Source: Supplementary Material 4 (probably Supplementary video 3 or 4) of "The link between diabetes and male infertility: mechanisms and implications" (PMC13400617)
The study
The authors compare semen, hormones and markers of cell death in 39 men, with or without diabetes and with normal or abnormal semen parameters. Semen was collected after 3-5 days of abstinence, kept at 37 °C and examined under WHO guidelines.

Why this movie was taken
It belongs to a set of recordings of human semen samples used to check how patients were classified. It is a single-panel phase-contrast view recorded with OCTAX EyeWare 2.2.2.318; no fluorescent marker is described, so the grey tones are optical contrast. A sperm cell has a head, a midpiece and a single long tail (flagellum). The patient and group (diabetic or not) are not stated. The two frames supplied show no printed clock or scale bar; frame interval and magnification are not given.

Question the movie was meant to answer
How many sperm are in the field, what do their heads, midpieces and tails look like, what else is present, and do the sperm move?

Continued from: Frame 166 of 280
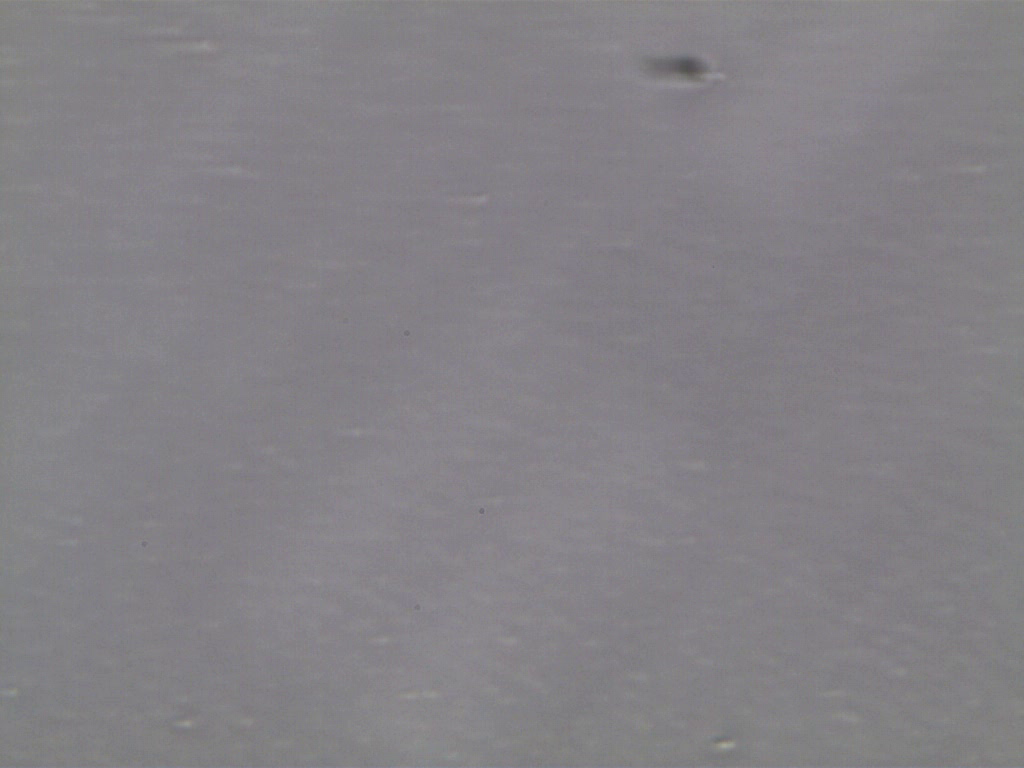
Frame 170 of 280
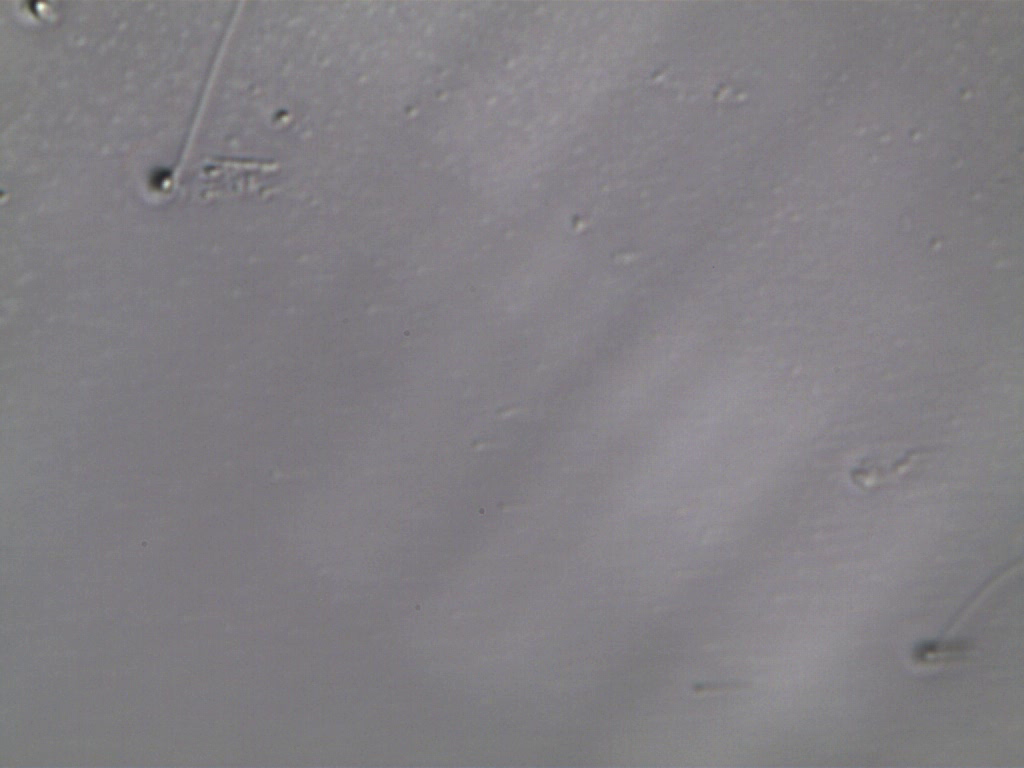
Sperm reappear as the stage sweeps quickly sideways to a new area, but their motility cannot be judged yet. During the sweep, cells and debris were smeared into streaks or lost, and the new cells are readable only in the last frame. Any sperm passed on the way cannot be counted.

Two sperm show a compact head with part of a flagellum, one nearly straight and one gently curved, and a third dark, refractile body is cut off by the field's edge. Neither visible stretch of tail has the sharp fold near the midpiece seen in some earlier cells, which again suggests that folding affects only part of the population. Both tails leave their heads toward roughly the same side, consistent with the flow alignment proposed before. The streak beside the lower head is motion smear, not a thickened midpiece or retained cytoplasm.

A small irregular body near that cell is also smeared, so it could be one fragment or several; it is too short and uneven to call a flagellum. Granules can be made out around the upper sperm, but around the lower one the remaining blur would hide them, so their spread cannot be judged yet.

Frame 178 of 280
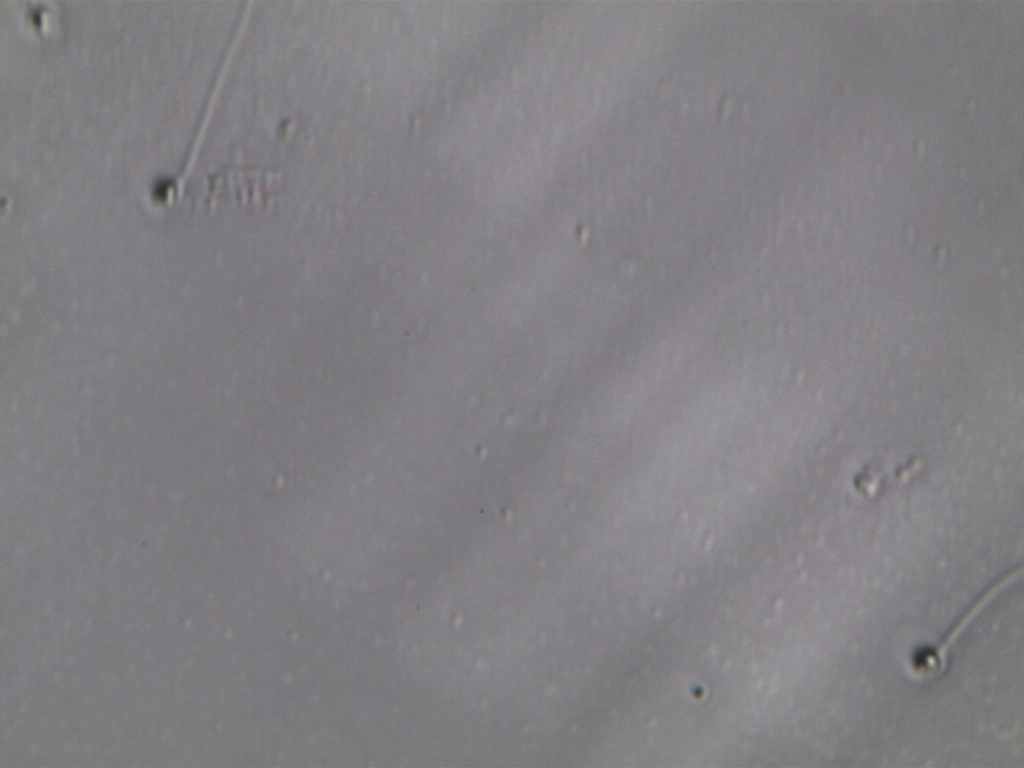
The two newly revealed sperm can now be judged, and they neither swim nor beat: while the stage rests, each head keeps its place and the visible flagellum keeps its shape, straight in the upper cell and curved in the lower. A small vertical stage move at the end shifts cells, granules and debris together, as expected of material stuck to the glass or held in a set film, so this stillness cannot be assigned to the donor's dynein or energy supply.

The sharper view shows that the irregular body is two separate pieces, and that granules surround both sperm. These pieces are probably debris or cytoplasmic fragments. A small round body nearby is well below head size and tailless, so a normal detached head is unlikely. Both sperm heads look round and refractile, but an acrosome or midpiece defect cannot be read at this focus.

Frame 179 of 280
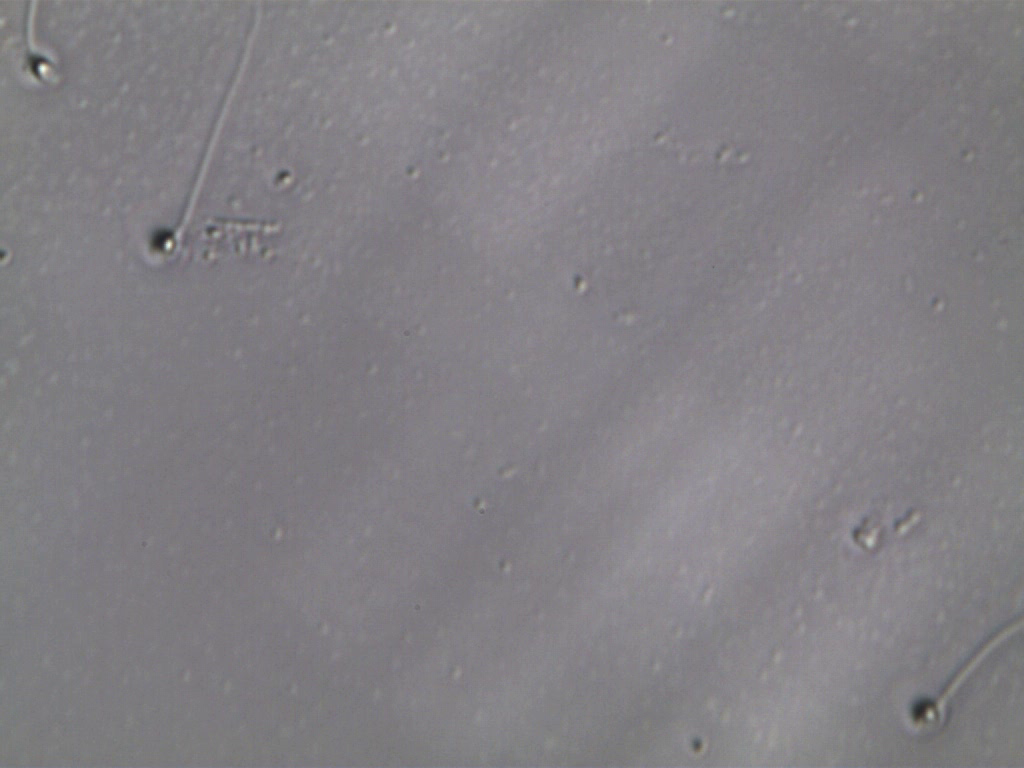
A third sperm joins the two already in view, and those two still neither swim nor beat: cells, granules and debris all shift by the same distance as the vertical stage move continues, with head spacing and visible tail curves unchanged. One frame step adds only a little to the case that they are held in place.

The newcomer had shown only its dark head at the edge of the field; the move now exposes the start of its flagellum, so this area holds at least three sperm. Its tail leaves the head on the same side as the others, consistent with flow alignment, and turns mildly just behind the head without the sharp fold seen earlier. Its motility cannot be judged yet. More of the upper sperm's tail shows a gentle outer curve, so "straight" described only its nearer part.

The cluster beside that sperm's head resolves into small grains in rows with a thin bar, probably dried or crystallised seminal material or debris rather than retained cytoplasm, since it lies apart from the head.

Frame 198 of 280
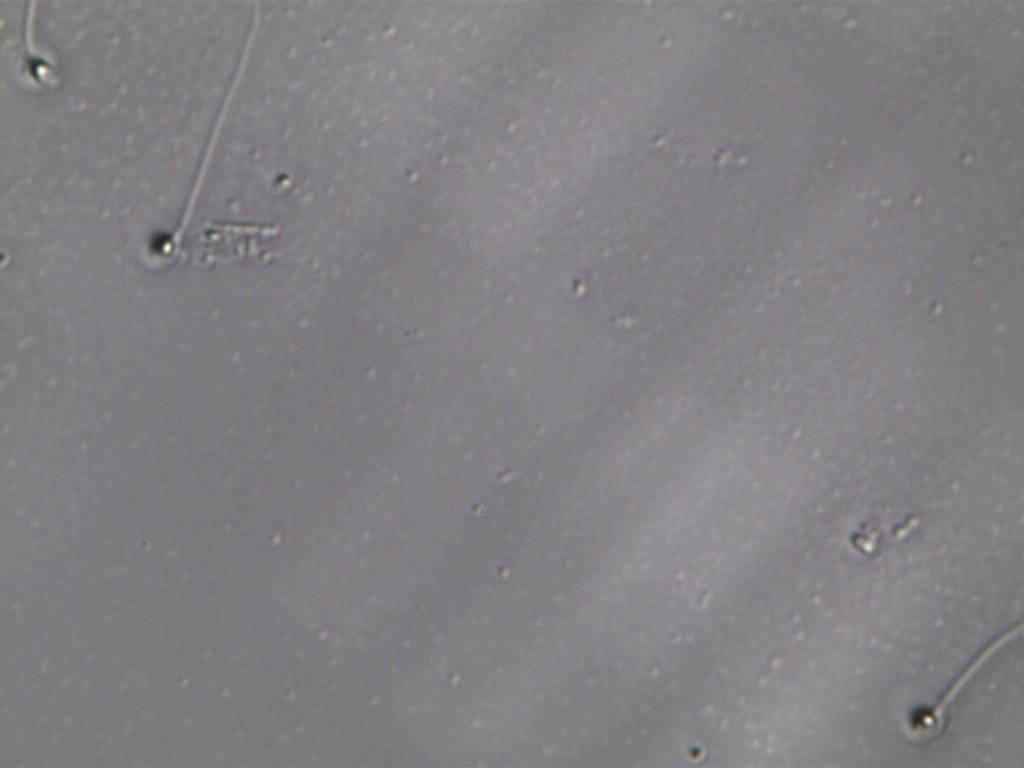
The newly exposed third sperm can now be judged, and it shows no swimming or beating, nor do the other two. Once the stage move ends early in the interval, all three heads stay put and the visible tail stretches keep their curves. The third cell shows only the start of its flagellum, but a beating tail normally rocks its head, and this head holds steady, so hidden distal beating is unlikely.

The lower sperm shifts slightly farther than the upper two as the move ends, but debris beside it shifts equally, so this is probably camera readout during motion rather than swimming.

Afterwards, the fine granules show no obvious jitter and the rows of grains beside the upper head neither spread nor dissolve. This fits material stuck to the glass or held in a set film, but still granules also occur beside swimming sperm in a companion recording. Stopped dynein sliding could reflect the preparation, cell death or a motility defect, and this stretch cannot separate them.

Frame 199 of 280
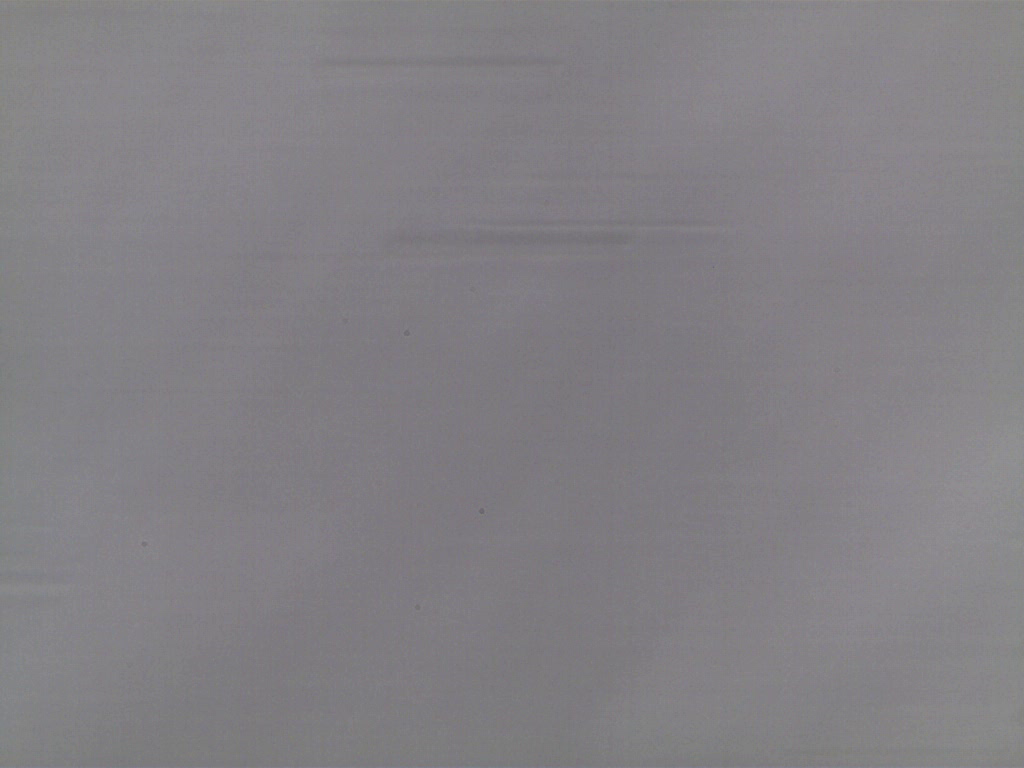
The sperm show no behaviour of their own in this step: a fast sideways stage move carries the field along, so the vanished cells and granules have not dispersed, lysed or swum off. The two upper heads survive as long streaks at nearly their former heights, and the thin bar beside one head leaves its own streak next to that head's. Cells and debris therefore appear to travel together, as expected of material held in a set film, though blur this strong adds little to that case.

The flagella disappear because thin tails lying across the direction of travel are smeared below visible contrast; tail loss or breakage is not implied. The lower sperm has probably left the field, since its former place is blank. A faint streak entering at the opposite edge may be another head or debris, but it cannot be counted as a sperm, and neither motility nor form can be judged until the stage stops.

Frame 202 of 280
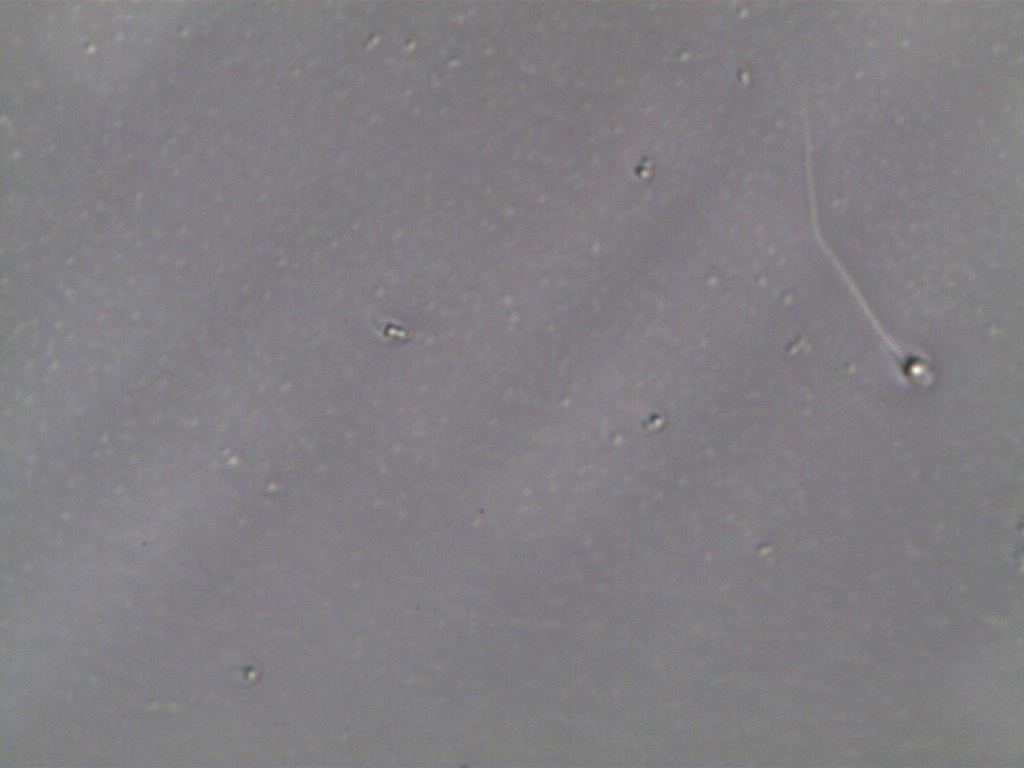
Another whole sperm comes into view as the stage sweep ends, but only this last frame is sharp, so its motility cannot be judged yet. During the sweep its head and a nearby debris particle left streaks with nearly the same spacing they have now, as expected if both are held in place. The faint streak entering last time crossed the field and largely left it without being resolved, so it still cannot be counted as a sperm.

The new sperm has a compact, refractile head, and its flagellum runs nearly straight for several head lengths before turning sharply. That is well beyond the usual reach of a human midpiece, so this bend probably lies in the principal piece. If it stays fixed, weakness at the midpiece junction could not explain every bend, and drag or drying becomes likelier; if it travels, it is part of a beat. The small tailless bodies and granules around it are probably debris or cytoplasmic fragments, and this stretch is again poor in sperm.

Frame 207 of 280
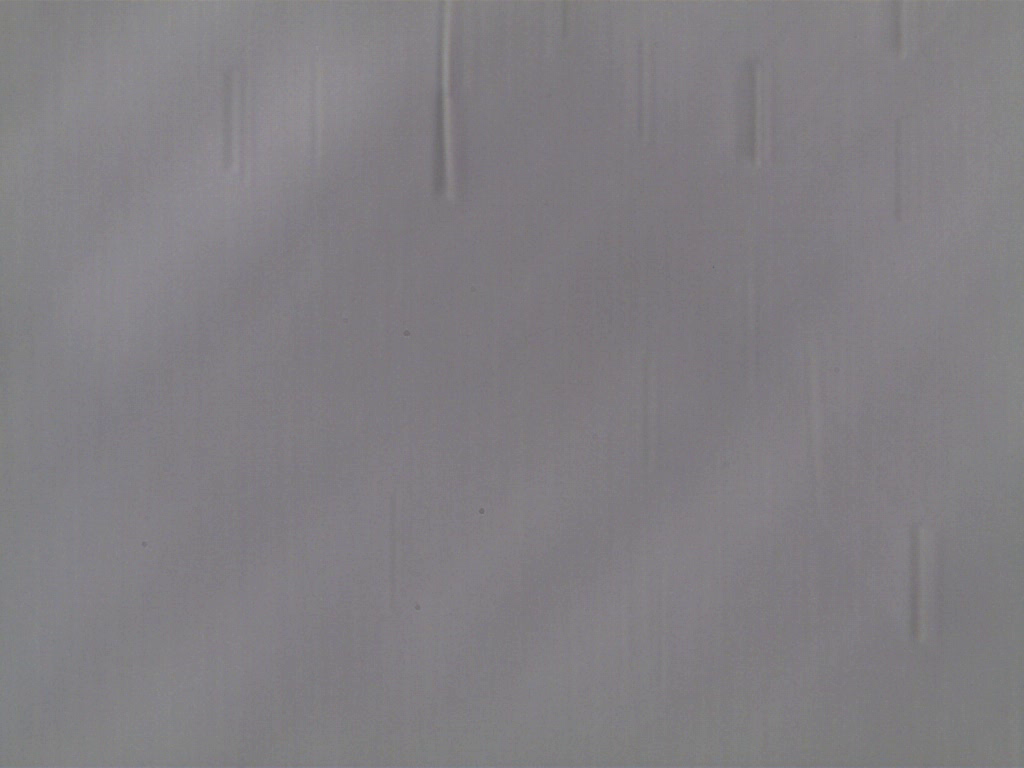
The recently revealed sperm does not swim or beat before the stage moves: its head holds still, and the sharp bend well behind the usual midpiece neither travels nor relaxes. That favours a fixed fold in the principal piece, although only a few frames were readable. Weakness at the midpiece junction therefore probably cannot explain every folded tail. Drag or drying fits better, but a local defect in the axoneme or fibrous sheath remains possible.

A fast vertical move then smears the field. The sperm's head becomes a streak continuous with its former place, and its distal flagellum, lying nearly along the travel, persists as a faint line at about the same spacing. Head and distal tail are apparently carried together, as expected of a cell held in a set film; the oblique proximal tail is blurred away, not lost.

New streaks enter, one longer than the rest. It could be a sperm with its flagellum along the travel, but it cannot yet be identified or its motility judged.

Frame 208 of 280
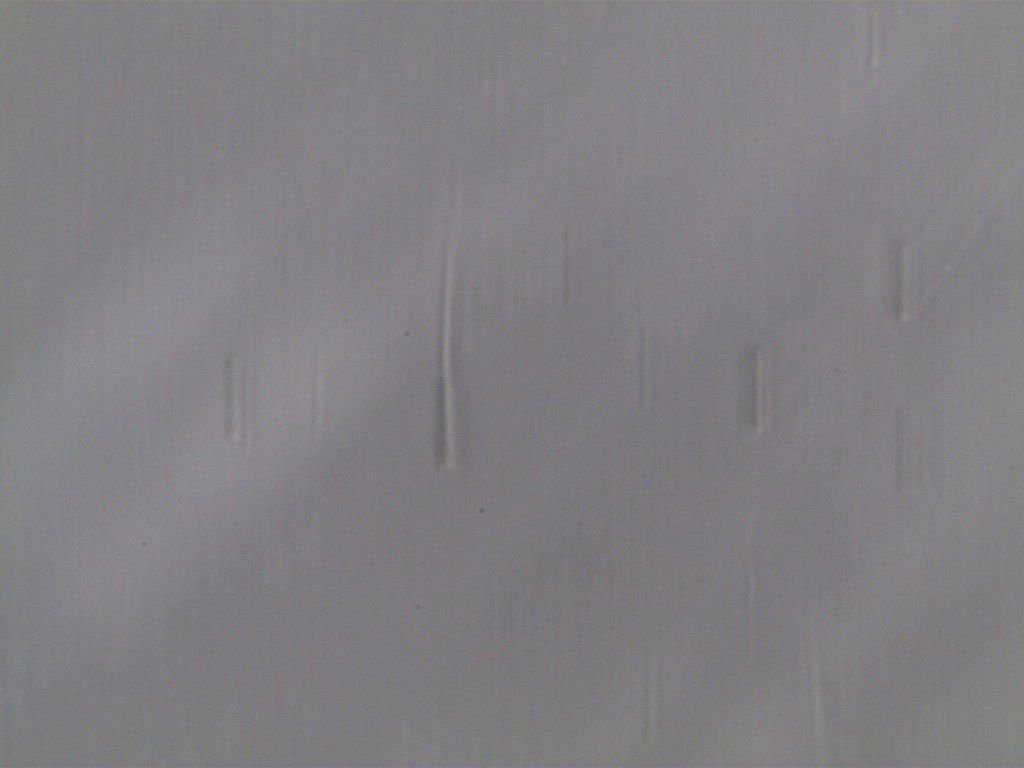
The sperm again show no behaviour of their own: the stage carries the field on along the same vertical path, and the head and debris streaks all advance by nearly the same distance. The folded sperm's head leaves the field, while its distal flagellum lingers as a faint line near the exit, so the cell has been carried away rather than swum off.

The long streak that entered last time now shows both ends. Its leading part is thick and about as long as the other streaks, as a smeared compact head would be, while a thinner, slightly curved line trails behind. A sperm with its flagellum lying nearly along the travel is now the likeliest reading. Faint oblique traces also reach back from two other streaks and may be blurred flagella, so this area could hold several sperm, but they cannot be counted yet.

The streaks shorten slightly, so the stage is probably slowing; motility and tail defects must wait until it stops.

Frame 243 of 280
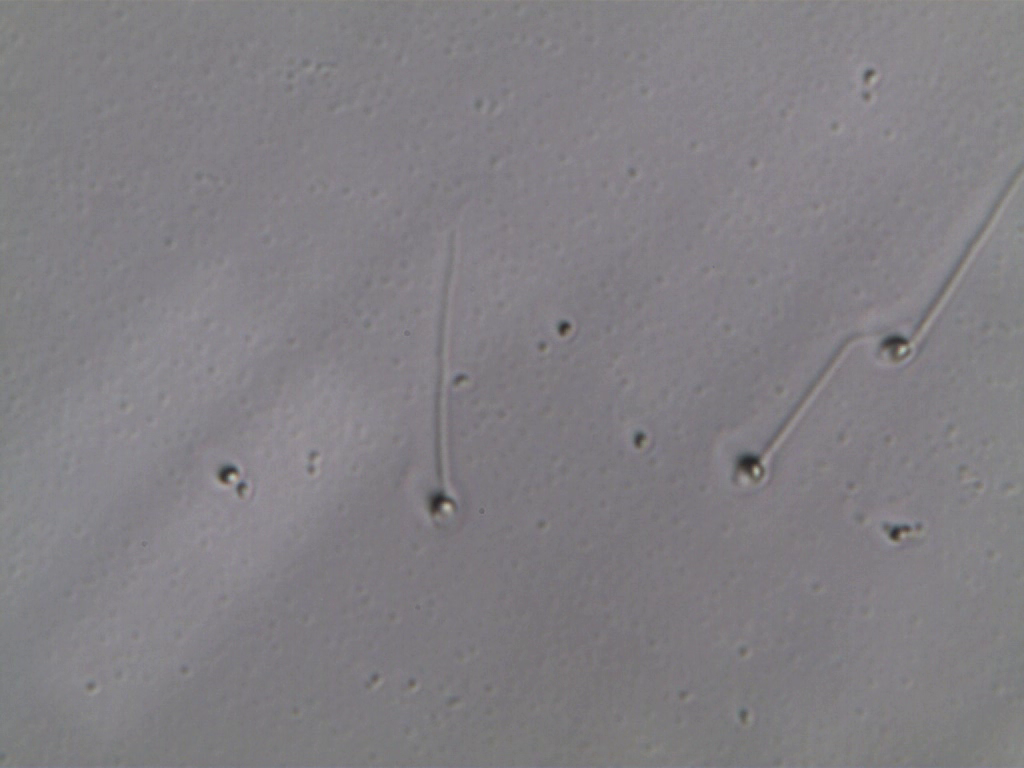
With the stage at rest, three sperm can be judged, and none swims or beats: through a focus sweep each head stays put and each visible flagellum keeps its shape, while the granules also hold their places. Stopped dynein sliding again cannot be separated from trapping in a set film. The heads' and granules' turns between bright and dark are optical.

The long streak is confirmed as a sperm with a gently curved tail, and the two oblique traces as flagella; the other streaks with visible counterparts are small tailless bodies or debris.

In the right-hand pair, the lower sperm's flagellum bends sharply several head lengths back, probably in the principal piece, just before the upper head. Its visible length is shorter than the lone sperm's tail, and the upper cell's tail looks thicker at some focus levels, so it probably passes that head and continues alongside. Contact with a neighbour during spreading could therefore cause this bend, without an axonemal defect.

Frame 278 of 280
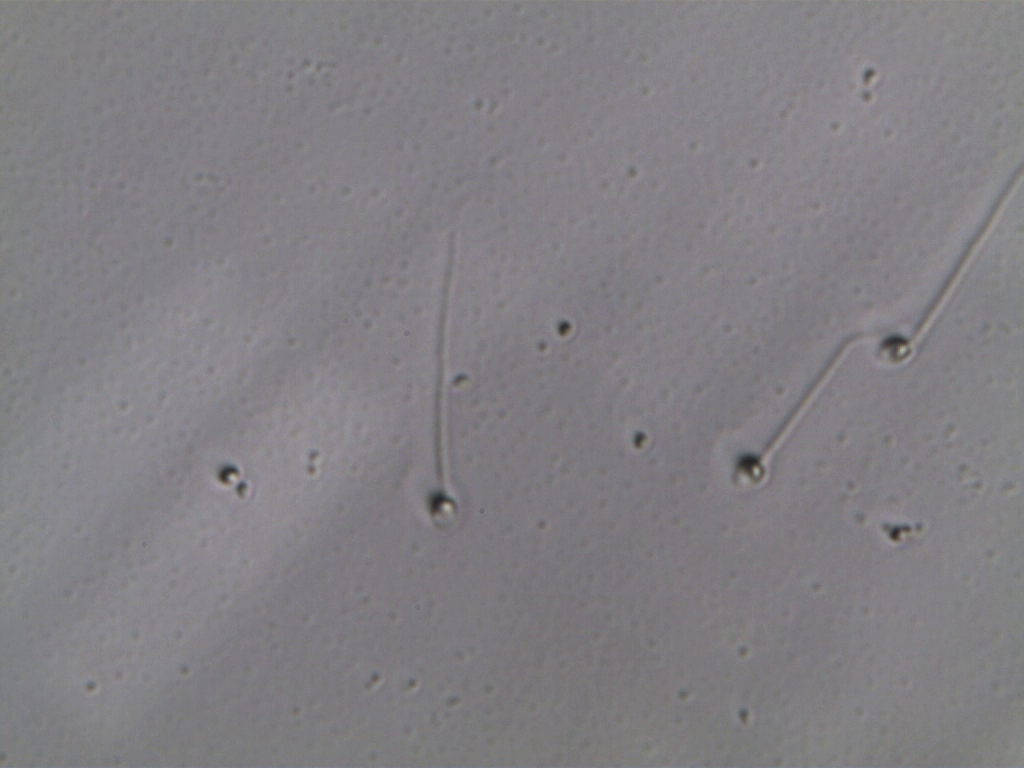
The three sperm still show no swimming or beating. The stage rests throughout, and after a brief focus sweep near the start the view holds steady for almost 30 frames, during which every head keeps its place and every visible flagellum keeps its shape. That steady stretch is one of the clearest looks at motility in the movie, because neither stage travel nor a focus change could hide a beat. The sharp bend beside the upper head of the pair neither travels nor relaxes, so it is a fixed fold rather than a dynein-driven wave. Contact during spreading remains a plausible cause.

The fine granules turn bright during the sweep and dark again afterwards, but they do not visibly jitter or drift. A set film or attachment to the glass fits this, so death, dynein failure and immobilisation by the preparation cannot be separated without a vitality test.

The lone sperm's flagellum is roughly eight to ten head lengths long, close to normal human proportions, so a short-tail defect is unlikely in this cell.

